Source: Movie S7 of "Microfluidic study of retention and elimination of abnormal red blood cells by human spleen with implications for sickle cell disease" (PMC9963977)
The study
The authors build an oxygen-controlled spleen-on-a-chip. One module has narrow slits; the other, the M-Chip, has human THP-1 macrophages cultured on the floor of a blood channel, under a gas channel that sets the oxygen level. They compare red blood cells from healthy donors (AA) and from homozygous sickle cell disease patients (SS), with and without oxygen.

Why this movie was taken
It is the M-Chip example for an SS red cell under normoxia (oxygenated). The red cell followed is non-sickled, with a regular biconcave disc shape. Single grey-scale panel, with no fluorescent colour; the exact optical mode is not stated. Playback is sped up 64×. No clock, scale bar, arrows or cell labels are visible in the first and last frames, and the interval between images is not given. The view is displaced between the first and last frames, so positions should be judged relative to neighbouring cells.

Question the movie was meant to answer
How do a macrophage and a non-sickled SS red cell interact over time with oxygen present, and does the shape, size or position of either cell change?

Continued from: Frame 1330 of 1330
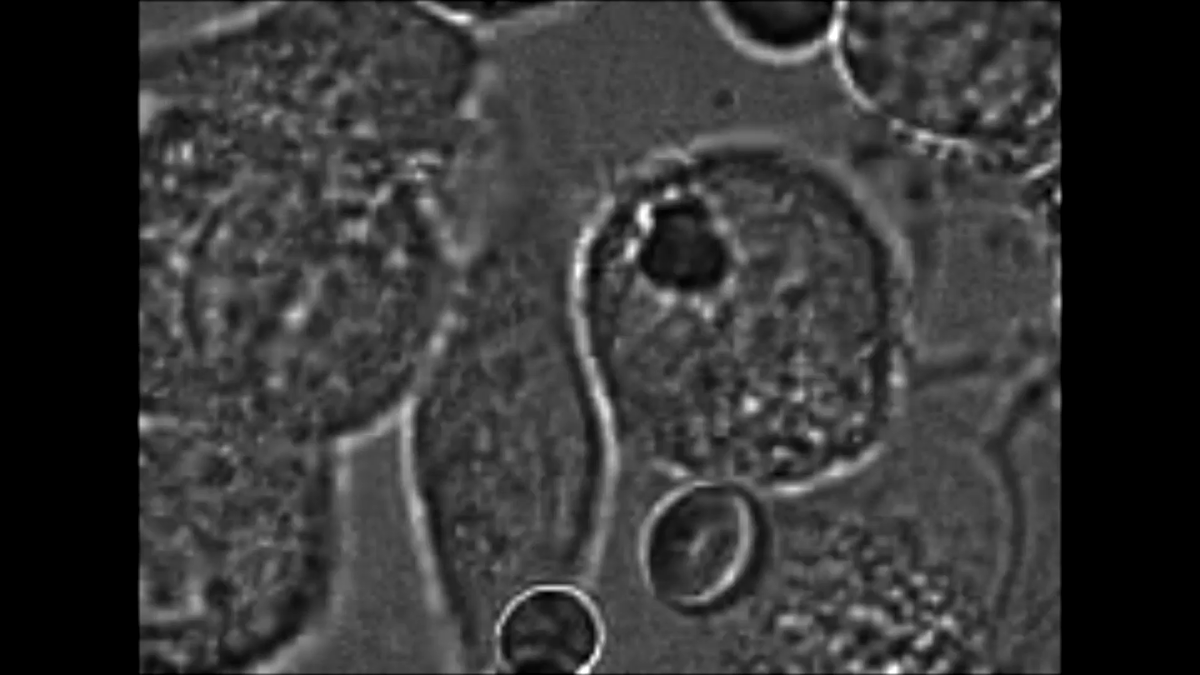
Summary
Macrophages test red cells by contact, then grip some with actin-driven membrane and engulf them. Oxygen keeps HbS soluble, so red cells can stay discs while being tested. Times are frame numbers because the interval is unknown.

The upper red cell touches the central macrophage at about frame 16, then stays a dimpled, mildly oval disc with no cup around it, unchanged in shape until about 295. Between 298 and 322 it folds at the contact into a dome, probably pulled by phagocyte membrane. Its free part rounds into a sphere (by about 376), then shrinks while dark lobes grow on the gripped side, and the parts merge by 520 into a compact, folded body. By 688 it is a smooth, dark sphere apparently inside. It then stays dark relative to its surroundings and similar in size to 1330, with no visible digestion, although image brightness itself changes strongly after about 1245.

The lower red cell pivots against the macrophage throughout, uneaten. Another red cell, cut by the field's lower edge, crumples beneath a speckled fringe from about 232 to 412, perhaps a second capture by an unseen or adjoining phagocyte. A second macrophage reaches the other upper red cell at about 664–697, probes around it and deforms it slightly by 856, without engulfing it. The central macrophage becomes more compact and ruffles its margin, conspicuously around 1110–1282.

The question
The movie answers partly. The central macrophage holds one disc-shaped SS red cell at its surface (16–295), deforms it (298–352) and apparently engulfs it (352–688). The red cell changes from a dimpled disc to a dome, then a sphere with a tail, a folded body and an internal sphere about 0.7 of the disc's width, as expected for rounding at constant volume. It moves from beside the macrophage into its upper shoulder and stays there. The macrophage rounds up modestly but does not visibly crawl toward its target; the first approach was the red cell's movement.

Membrane sealing, digestion and the recognition signal are not resolved. Without labels, the cell the authors followed is uncertain, and there is no AA or low-oxygen comparison here.

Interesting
1. One red cell is eaten while two others, also in contact, are not; a further cell at the field's edge is crumpled, its fate unclear. Hidden membrane damage or firmer adhesion could decide this. The difference is clear, the cause a guess. Staining phosphatidylserine, bound antibody and CD47 before imaging, then blocking each cue, would test it.

2. Contact long precedes deformation (about 16 to 298), yet the fold then takes only about 25 frames, so recognition or grip may need to build up to a threshold. I am fairly sure of the delay, less so that it reflects signalling, because simple resting contact looks the same. The later growth of lobes on the gripped side as the outer sphere shrinks suggests squeezing at the cup's rim, as seen with other targets (PMC8585483). Live actin, myosin-II and Syk reporters, with Fc-receptor blocking, could test both.

3. The cargo rounds up but then stays dark through to 1330, with bright specks persisting on its flank side late on. In the same study's low-oxygen movie of prolonged digestion (S13), a sickled cargo becomes patchy and fades, so breakdown can be seen in such images when it happens. Haemoglobin may be retained here while the phagosome matures, and the specks may be vesicles near it. I am confident that no major loss of contrast occurs, but unsure about maturation or the specks' identity. Haemoglobin absorption imaging, LAMP1 and pH reporters, and longer recording would test this.

